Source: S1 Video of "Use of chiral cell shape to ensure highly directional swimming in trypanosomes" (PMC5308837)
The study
The author films and simulates the swimming of the insect-stage forms of two single-flagellum parasites, Trypanosoma brucei and Leishmania mexicana, and of a T. brucei shape mutant, to ask how cell shape and flagellar movement relate to swimming behaviour.

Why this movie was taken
It shows single swimming cells at high magnification. Three stacked panels, one cell each. Top: T. brucei procyclic trypomastigote (ClpGM6 RNAi line, uninduced), with its flagellum attached along much of the cell body. Middle: the same line after 72 h of ClpGM6 RNAi, which shortens the flagellum attachment zone and leaves a long free flagellum (epimastigote-like). Bottom: L. mexicana promastigote. Phase contrast, no fluorescent marker, 100x objective, chamber about 10 µm deep, 26°C. Captured at 200 Hz (5 ms per frame); playback at 1/8 of real speed. Average forward swimming was digitally subtracted for this analysis, so cells should stay roughly in place. No clock or scale bar.

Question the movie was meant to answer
How do the flagellum and the cell body move during swimming in each of the three cell types, and do these movements differ between them?

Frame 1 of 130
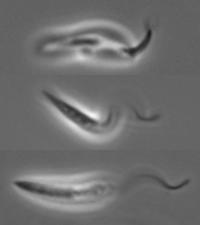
These trypanosomatids each swim with one flagellum, whose dynein-driven 9+2 axoneme, stiffened by a paraflagellar rod, bends against a cell body held in shape by a microtubule corset. In earlier work, waves usually start at the flagellar tip and run toward the base, pulling the cell flagellum-first; base-to-tip beats tend to reorient it. The *T. brucei* trypomastigote has its flagellum fastened along its side by the flagellum attachment zone, so bending should also deform the body. ClpGM6 loss shortens that attachment, while *Leishmania* has a free flagellum emerging from its anterior pocket. The comparison therefore asks how attachment changes the way bending is shared between flagellum and body.

All three cells are caught in bent postures. The trypomastigote's slender anterior end is sharply curved and in focus while its wider body is blurred, so the cell probably extends through depth. The knockdown cell keeps a fairly straight, tapered posterior but curves anteriorly, where its flagellum fades from focus before the tip reappears, suggesting an out-of-plane path. The *Leishmania* body is only gently curved, and its flagellum carries opposing bends, close to one wavelength. One frame cannot reveal wave direction or body rotation.

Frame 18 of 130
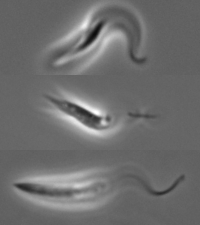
All three cells are driven by bends travelling from flagellar tip to base, settling the wave direction left open earlier. In *Leishmania*, each bend starts near the tip and runs smoothly toward the pocket. The waveform recurs about every 40 ms, giving two beats at roughly 25 Hz, while the body only rocks by several degrees, probably because its microtubule corset resists bending and fluid drag balances the flagellum's side-to-side force.

The trypomastigote's attached flagellum bends the body with it. The anterior curve moves back into the wider body, an opposing bend follows and grows into a deep arch, and a new hook forms at the tip. The starting posture has not returned after 85 ms, so this cell beats at less than half *Leishmania*'s rate. The posterior swings in response, and the sharply focused region shifts toward mid-body, suggesting rolling or a three-dimensional wave.

In the knockdown, bends pass from the free flagellum into a flexing anterior, while the posterior stays straighter. Its flagellum repeatedly leaves focus, and the dark spot at the anterior is probably flagellum or cell tip seen nearly end-on.

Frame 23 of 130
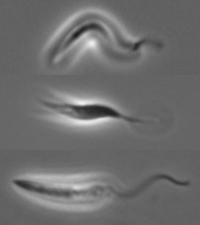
Each cell passes its newest bend toward the base, and they differ in how far that bend carries into the body. The trypomastigote's deep arch slides back into the thicker mid-body, which curves with it. The small hook at the tip grows into a broad opposing bend, and the posterior tilts more steeply, as expected if the attachment zone makes body and axoneme bend as one beam. A sharp dark kink then appears near the anterior tip while the end beyond it blurs, so the wave probably turns out of plane there.

In the knockdown, the dark spot opens out into a tapering anterior continuous with the flagellum, supporting the end-on reading. The anterior body reverses its curvature within 25 ms and the whole body tilts, so the remaining attachment, or the flagellar base, still transmits considerable bending.

*Leishmania*'s flagellum nearly inverts its waveform, consistent with just over half of a 40 ms beat, while its body keeps its shape and rocks through only about 7°. The flagellum remains largely in view, suggesting a more planar beat.

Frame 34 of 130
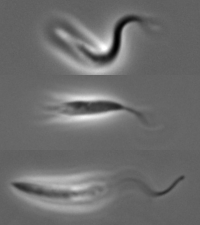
Attachment continues to turn the trypomastigote's beat into whole-body bending. Over 55 ms its old arch runs back and flattens into the posterior, while the opposing bend behind the former kink deepens until the cell is almost V-shaped and the posterior swings to the opposite side. A fresh curve has already formed near the anterior tip. The kink briefly looks broken, then resolves into one continuous, sharply focused curve, so that segment was probably steeply inclined through depth; rolling and a non-planar wave both remain possible.

The knockdown's anterior dips and appears end-on again, about 60 ms after the earlier instance, with its flagellum nearly lost from focus. The flagellum then reappears distally and reconnects, now curving sideways, as the anterior straightens. This recurrence hints at a regular three-dimensional beat, but two instances cannot establish a period.

*Leishmania* completes about 1.4 further tip-to-base beats, nearly repeating its starting waveform after 40 ms and supporting the 25 Hz estimate. Its body still only rocks slightly.

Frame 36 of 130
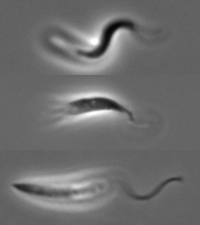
Within 10 ms, a bend moves from the free flagellum into the knockdown cell's body. The flagellum's sharp turn shifts closer to the cell and tightens into a hook at the anterior end, while the nearly straight body bows into an arch. This bending reaches mid-body, so the posterior stiffness noted earlier is relative: the shortened attachment, or leverage from the flagellar base, can still flex much of the cell. The flagellum beyond the hook fades from focus, consistent with another out-of-plane excursion.

In the trypomastigote, both opposing bends slide toward the posterior together. The V opens and the posterior tilts less steeply, as expected if the trailing body is deflected by each passing bend. The anterior tip blurs, so it has probably left the focal plane.

*Leishmania*'s main bend moves about a quarter wavelength toward the pocket as an opposing curve forms at the tip, matching a 40 ms beat. Its body keeps its shape, so bending remains largely confined to the flagellum.

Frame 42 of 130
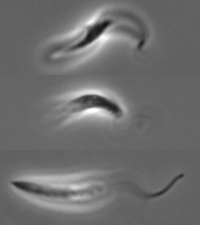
Attachment makes the trypomastigote's travelling bend reshape nearly the whole cell over these 30 ms. The posterior bend flattens as the trailing end swings across, while the anterior curve widens into a broad arch. The tip returns to focus and hooks over as the segment behind it stays blurred, so the anterior probably arches out of the focal plane and back. That indicates a three-dimensional bend, though rolling could contribute.

In the knockdown, the arch deepens toward the anterior as the hook at the flagellar base disappears from focus. The body's anterior end turns down and looks blunt, and only a faint distal ring of flagellum remains, probably because the free flagellum now points steeply through depth. The posterior changes little.

*Leishmania* passes one bend into the pocket region and forms its replacement near the tip, about a quarter wavelength short of repeating its waveform, as 30 ms of a 40 ms beat predicts. Its body rocks through about 5° without changing shape, but the proximal flagellum blurs, so its beat is probably tilted or not perfectly planar.

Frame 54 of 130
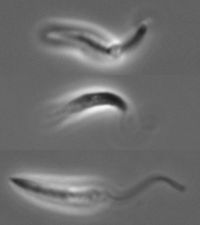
The *Leishmania* axoneme holds a very regular beat. Its waveform recurs at 40 ms, and after 60 ms it is close to inverted, which fits 1.5 beats at 25 Hz. The proximal flagellum blurs again at the same phase, so the tilt or non-planarity is built into the beat. The body keeps its shape and rocks by only a few degrees.

The trypomastigote spreads a slower wave along its whole body. Its deep mid-body arch runs back and flattens into the posterior, which swings across, while the opposing bend follows and the tip sweeps to the other side. The anterior kink and apparent gap return about 125 ms after their earlier appearance, and the rest of the cell's posture returns with them, so one full beat takes about that long, near 8 Hz. Drag and stiffness of the attached body probably slow this wave.

In the knockdown, a distal flagellar loop tightens toward the base. The body straightens as the flagellum reconnects in view, then arches again anteriorly when the hook arrives, roughly 30–40 ms later. This strengthens the case that flagellar bends drive its body flexing.

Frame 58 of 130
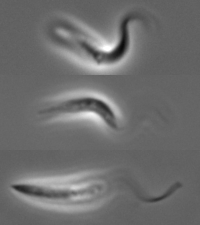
In *Leishmania*, the axoneme completes the half-beat expected in 20 ms at 25 Hz: the crest runs toward the pocket, an opposing bend grows behind it from the tip, and the waveform ends almost inverted. The proximal flagellum fades as the crest reaches it. The body only rocks, its posterior tip dipping as the flagellar base rises, probably because drag on the broad body balances the flagellum's sideways force.

The trypomastigote's anterior curve tightens into a deep U and the posterior tilts more steeply, so this bend folds the attached body. A reverse hook comes into view at the tip, making the anterior S-shaped. The apparent gap shifts slightly posteriorly and closes into a continuous dark body, which again favours a steeply inclined, three-dimensional segment, perhaps with rolling.

In the knockdown, the arch moves back toward mid-body. The blunt anterior lengthens into a taper and the flagellar base briefly reappears, supporting tilt through depth. The posterior swings and sharpens as the bend arrives, so it too is moved by the flagellum.

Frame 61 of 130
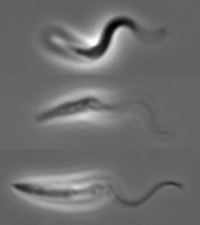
The knockdown's whole body changes its tilt through depth over these 15 ms as its flagellum passes into the next phase of the beat. Its long-blurred posterior starts to come into focus and swings the other way, while mid-body and anterior lose their sharp, dark contrast. The downturned anterior swings back into a level, narrow taper, and the free flagellum emerges from blur as a continuous S joined to it, with a fresh curve at the tip. Drag on the body, making it counter-rotate, probably accounts for the sideways swing. Emergence of the distal flagellum before its base again fits a bend that rotates through depth.

The trypomastigote carries two opposing bends backward together. The deep U opens as it moves into the thicker body, while the reverse hook grows into a broad, sharply focused crest and a third curve begins at the blurred tip. Several bends therefore share one attached body, and its posterior swings flatter as they advance.

*Leishmania*'s main bend moves a little over a third of a wavelength toward the pocket and a new crest forms at the tip. Its proximal flagellum regains focus, and its body rocks by only about 3°.

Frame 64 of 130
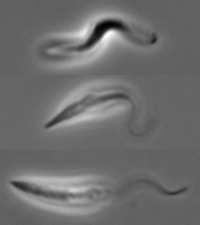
The knockdown's free flagellum passes another bend to its anterior end, and the body tilts in response. Within 15 ms the flagellum's S compresses: the proximal curve sharpens into a steep turn at the tip of the anterior taper, while the distal curve rounds into a hook. The taper rises and comes into focus as the posterior swings the opposite way and sharpens, as expected if drag makes the body counter-rotate. Most of the cell is now in view, so this phase probably lies closer to the focal plane.

The trypomastigote's crest slides back into the thicker body as the bend behind it flattens, and the posterior swings almost level. Its tip emerges sharply hooked while the preceding segment stays blurred, closely repeating its posture of about 125 ms ago; the out-of-plane anterior arch therefore recurs once per beat.

*Leishmania*'s crest travels about 0.37 wavelength toward the pocket, matching 15 ms of a 40 ms beat. The proximal flagellum blurs again as the body rocks slightly.

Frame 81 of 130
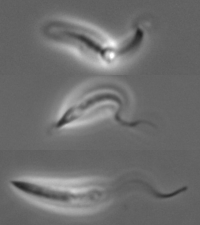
The three cells now show clearly different rhythms. *Leishmania* completes just over two beats in 85 ms: its flagellar wave returns almost to its starting shape, advanced about a tenth of a wavelength toward the pocket, as a 40 ms beat predicts. Its body only rocks.

The knockdown's flagellar hook reaches the anterior, the flagellar base disappears from focus, and the S-shape and arched body return after about 70 ms. This suggests a repeating three-dimensional beat near 14 Hz. The posterior tip now blurs, so the body probably tilts too.

The trypomastigote does not return to its starting posture. Its crest runs into the posterior as a new opposing bend moves back from the tip, folding the cell into a V. As the crest passes, the posterior comes into sharp focus, which it did not do in the two earlier beats, so the cell's tilt or roll is probably drifting slowly. The bright spot and gap at the fold suggest a segment steeply inclined through depth. Such gaps have recurred every 125–130 ms, again near 8 Hz. Drag and stiffness of the attached body could explain this slower rhythm, though these are single cells.

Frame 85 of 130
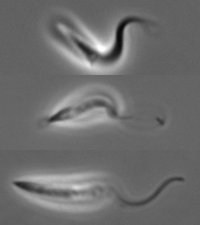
Attachment again makes the trypomastigote's body carry the beat. Over 20 ms the fold at mid-body rounds into a deep U, the posterior tilts more steeply, and a reverse bend comes into focus toward the tip, giving an S-shaped anterior. The bright spot fades and the gap closes into continuous dark body, again favouring a segment tilted through depth over a real break. This replays the sequence seen 135 ms ago, supporting a beat near 7–8 Hz, although rolling at the same rate could contribute.

The knockdown's arch moves back toward mid-body and flattens, while its anterior blunts as the proximal flagellum fades. The flagellar tip appears as an isolated dark segment, so the flagellum between probably loops out of the focal plane and back.

*Leishmania* completes the expected half-beat, almost inverting its waveform. The proximal crest was blurred, but the opposing bend that replaces it is sharp, so the two half-beats probably reach different depths, as in a tilted or slightly non-planar beat.

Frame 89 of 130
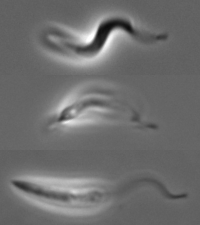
The knockdown's beat clearly runs through depth during this interval. An isolated dark segment of its free flagellum appears just behind the tip and moves toward the base over about 10 ms, while the flagellum between it and the body is lost from view. This is probably where a steeply inclined part of the tip-to-base wave crosses the focal plane. The body tilts too: its anterior dissolves into out-of-focus fringes, its posterior tip stays blurred, and only the region between keeps some detail. The shortened attachment, or the flagellar base, therefore seems to lever the whole body out of plane.

The trypomastigote's U opens as it slides into the thicker body, and the reverse bend follows as a broad crest. Its tip refocuses beyond a blurred segment, much as it did 130 ms ago, again fitting a 7–8 Hz beat.

*Leishmania* completes another half-beat, nearly inverting its waveform. The proximal crest blurs again at the same phase, while the rigid body rocks through about 6°.

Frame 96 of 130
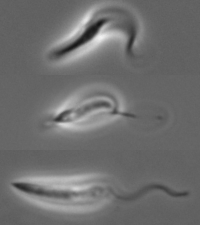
The trypomastigote's attached axoneme folds the anterior as earlier bends run off the posterior. Over 35 ms the posterior bend straightens and the trailing end swings across and sharpens from a blurred loop into a dark taper. The tip hook enlarges into a steep limb, making an arch whose top blurs while both sides stay sharp. That pattern favours an arch rising out of the focal plane, perhaps with rolling.

In the knockdown, the dark flagellar segment keeps moving inward until it meets the anterior, where the body emerges from blur as a tight curl joined to it. It probably marks a steep bend reaching the flagellar base and drawing the anterior over. The proximal flagellum then appears as a straight line, with its tip isolated beyond a faint stretch, while the posterior tip barely moves.

*Leishmania* falls about an eighth of a beat short of repeating its waveform, as a 40 ms period predicts. Its bend flattens visibly as it nears the pocket, through either lower amplitude there or tilt of the beat plane; the body only rocks.

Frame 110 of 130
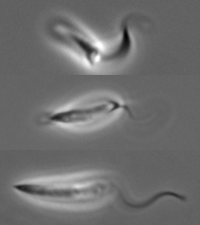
The three rhythms hold through these 70 ms. The trypomastigote passes its arch back along the attached body until it flattens into the posterior, which swings steeply across. The opposing bend behind it sharpens into a V, with the bright spot and gap returning at the fold 130–135 ms after their last appearance, supporting a beat near 7.5 Hz. Midway, nearly the whole cell came into focus as one continuous S, so the break is optical. The posterior then blurs back into a loop, showing that the body's depth or orientation changes within the beat, probably through tilt or rolling.

In the knockdown, two isolated flagellar segments move toward the body while its anterior dissolves, as if an out-of-plane loop crosses focus twice. The anterior then re-forms as a curl joined to the flagellum, 60–65 ms after the previous curl, suggesting 14–16 Hz. Its posterior sharpens as the body tilts back.

*Leishmania* ends about a quarter wavelength short of two full beats, as 25 Hz predicts. Its body rocks through about 6°, and its waves now run along a line turned roughly 7° to one side of their earlier path, perhaps slight steering or tilt.

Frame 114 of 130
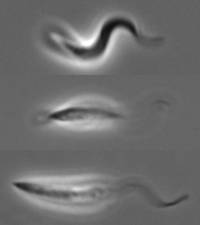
The trypomastigote's attached axoneme moves two opposing bends back along the body. Over 20 ms the fold rounds from a V into a U and shifts posteriorly. The apparent gap narrows to a seam within 10 ms and is nearly gone by 15 ms, so the segment has probably levelled into focus. Behind it a new bend grows into a broad, sharply focused crest, and a blurred reverse curve appears at the tip. The posterior stays a defocused loop and swings little, so this part of the beat passes with the trailing end still out of the focal plane.

In the knockdown, the steep bend at the flagellar base passes into the body: the anterior curl opens into a downturned taper while the body bows into a shallow arch. The proximal flagellum fades and an isolated distal hook appears, as it did about 145 ms ago, fitting two beats near 14 Hz.

*Leishmania* inverts its waveform in the expected half-beat. The crest reaching the proximal flagellum is again blurrier than the opposing bend it replaces, while the body only rocks.

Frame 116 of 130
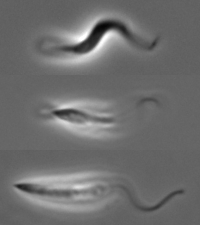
The trypomastigote's attached wave moves farther into the thick body and swings its posterior. Over 10 ms the focused crest moves back and the bend ahead of it shallows, while the trailing end drops from a slant to nearly level, mostly in the last 5 ms. It remains a defocused loop, so it swings sideways without returning to the focal plane. The tip sharpens into a hook beyond a faint segment about 130 ms after its last such appearance, again fitting 7–8 Hz.

In the knockdown, the isolated flagellar hook advances toward the cell, its link to the body still out of focus. The body's arch shifts posteriorly and its anterior levels off behind it, giving a shallow S. The anterior taper also blunts and the visible body shortens, so it probably tilts through depth as well as bending.

*Leishmania*'s wave travels about a quarter wavelength toward the pocket, as a 40 ms beat predicts, and a new opposing bend begins at the tip. Its body scarcely moves.

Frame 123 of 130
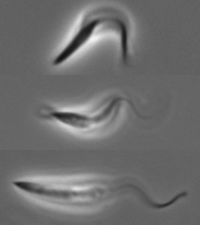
The trypomastigote's attached axoneme folds the anterior again as the previous bend runs off the posterior. Its hooked tip darkens to a spot, probably pointing through depth, then lengthens into a steep limb. The posterior swings down and sharpens from a blurred loop to a dark taper, leaving an arch with a blurred top and sharp sides. This replays the sequence of 130 ms ago, posterior refocusing included, so its depth change is tied to the 7–8 Hz beat. The posterior stayed blurred at this phase in the first two beats, so a slower tilt or roll is probably added.

In the knockdown, the isolated flagellar hook moves inward until it joins the anterior, which then curves up to meet it while the posterior hardly moves. The body now bows to the side opposite the one it held for about 400 ms, as it last did at the start; slow rolling would carry its bend around this way. Anterior and flagellum last joined about 65 ms ago, again fitting 14–16 Hz.

*Leishmania*'s wave falls slightly short of a full repeat, as 35 ms of a 40 ms beat predicts; its body only rocks.

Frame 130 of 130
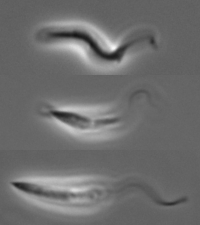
The trypomastigote's attached axoneme again bends the whole body: over 35 ms its arch slides back and flattens, and the posterior swings up to nearly level, then blurs. The steep anterior limb becomes a trough in the thicker body, while the tip fades and returns as a dark spot that turns into a hook. A small kink and bright spot form at the trough, probably the start of the recurring out-of-plane fold.

In the knockdown, the anterior curl relaxes into a level taper as its flagellar base vanishes and an isolated distal hook emerges, 70–75 ms after the last one, near 14 Hz. The posterior hardly moves, and the body keeps its new bow to the opposite side through this beat, so that reversal is slower than the beat itself, as rolling would be.

*Leishmania* stops about an eighth of a beat short of repeating, as 25 Hz predicts, with only slight rocking.

In these three cells, tip-to-base waves are shared by flagellum and body when attached, flex mainly the anterior when attachment is shortened, and stay in the flagellum in *Leishmania*. Whether attachment itself sets the different rhythms remains a guess.

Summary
Each cell swims with one dynein-driven flagellum whose bends start near the tip and travel toward the base. I saw no reversal in 645 ms. The cells differ in where that bending goes.

- Trypomastigote: The attachment zone makes axoneme and body bend together. Opposing curves pass back along the cell, flatten into the posterior and swing it. Folds with an apparent gap near 145, 270, 400 and 535 ms, and matching arches near 80, 205, 340, 475 and 605 ms, give a cycle of about 130 ms (7–8 Hz).
- Knockdown: Hooks run down the free flagellum and bend or tilt the anterior. Segments repeatedly leave and re-enter focus, roughly every 60–75 ms (about 14–16 Hz). More slowly, the body's average bow changes side twice, near 110 ms and again near 520–580 ms, and a different part of the body comes into focus near 300 ms.
- *Leishmania*: The waveform repeats every 40 ms (25 Hz) and stays in the flagellum. The body keeps its shape and rocks about 4° either side at the beat frequency, probably because its microtubule corset resists bending and its drag balances the flagellum's sideways force.

Forward speed cannot be judged, because translation was subtracted.

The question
The movie answers partly. It shows clearly that the movements differ. The trypomastigote bends along nearly its whole body (frames 42, 64, 110, 130). The knockdown combines a free-flagellum wave with anterior flexing and whole-body tilting (frames 36, 64, 96, 110, 123). *Leishmania* confines its wave to the flagellum, and its body keeps its shape (frames 1, 42, 64, 110, 130). All three waves run tip to base.

The three-dimensional paths remain unresolved: focus changes show depth but not handedness, and body rolling cannot be separated cleanly from tilt or non-planar bending. With one cell per type, and *Leishmania* a different species, the movie cannot show that attachment causes every difference or how shape affects speed or direction.

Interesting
1. *Leishmania* shows no obvious rolling through about 16 beats: its posterior stays sharp, and the same half-beat is blurred near the flagellar base throughout, though its waves turn about 7° to one side late on. In other work the *Leishmania* flagellum is nearly planar at any instant but its plane oscillates over each beat, and few cells rotate quickly [PMC6737910]. A tilted or oscillating beat plane would fit here; the shallow chamber may also suppress rolling. The lack of obvious rolling is fairly sure, the cause is not. Test: multi-plane or holographic imaging in deeper chambers.

2. Rolling may be slower than the beat in the *T. brucei* cells. Bloodstream trypanosomes roll at 2–3 Hz, about eight beats per turn [PMC3499580]. The knockdown's bow swings to one side and back in roughly half a second, about eight of its beats, as one such roll would produce, but this is a single passage and tilt could mimic it. The trypomastigote's fold recurs every beat, which favours a non-planar wave, while its posterior reaches sharp focus only from the third beat on, a slow drift that may be partial rolling. I am sure of the recurrence, less so of the rolling. Test: label the axoneme and an off-axis body landmark, then track both in 3D.

3. The trypomastigote's 7–8 Hz is slow beside the 15–20 Hz usually reported for *T. brucei* tip-to-base beats [PMC6737910], so this one cell, or confinement, may be unusual. Knockdown rhythm falls between the other two. Less attached body may mean less load on the axoneme, but this is a guess from single cells. Test: measure beat frequency in many cells during RNAi against attachment length, and vary medium viscosity.

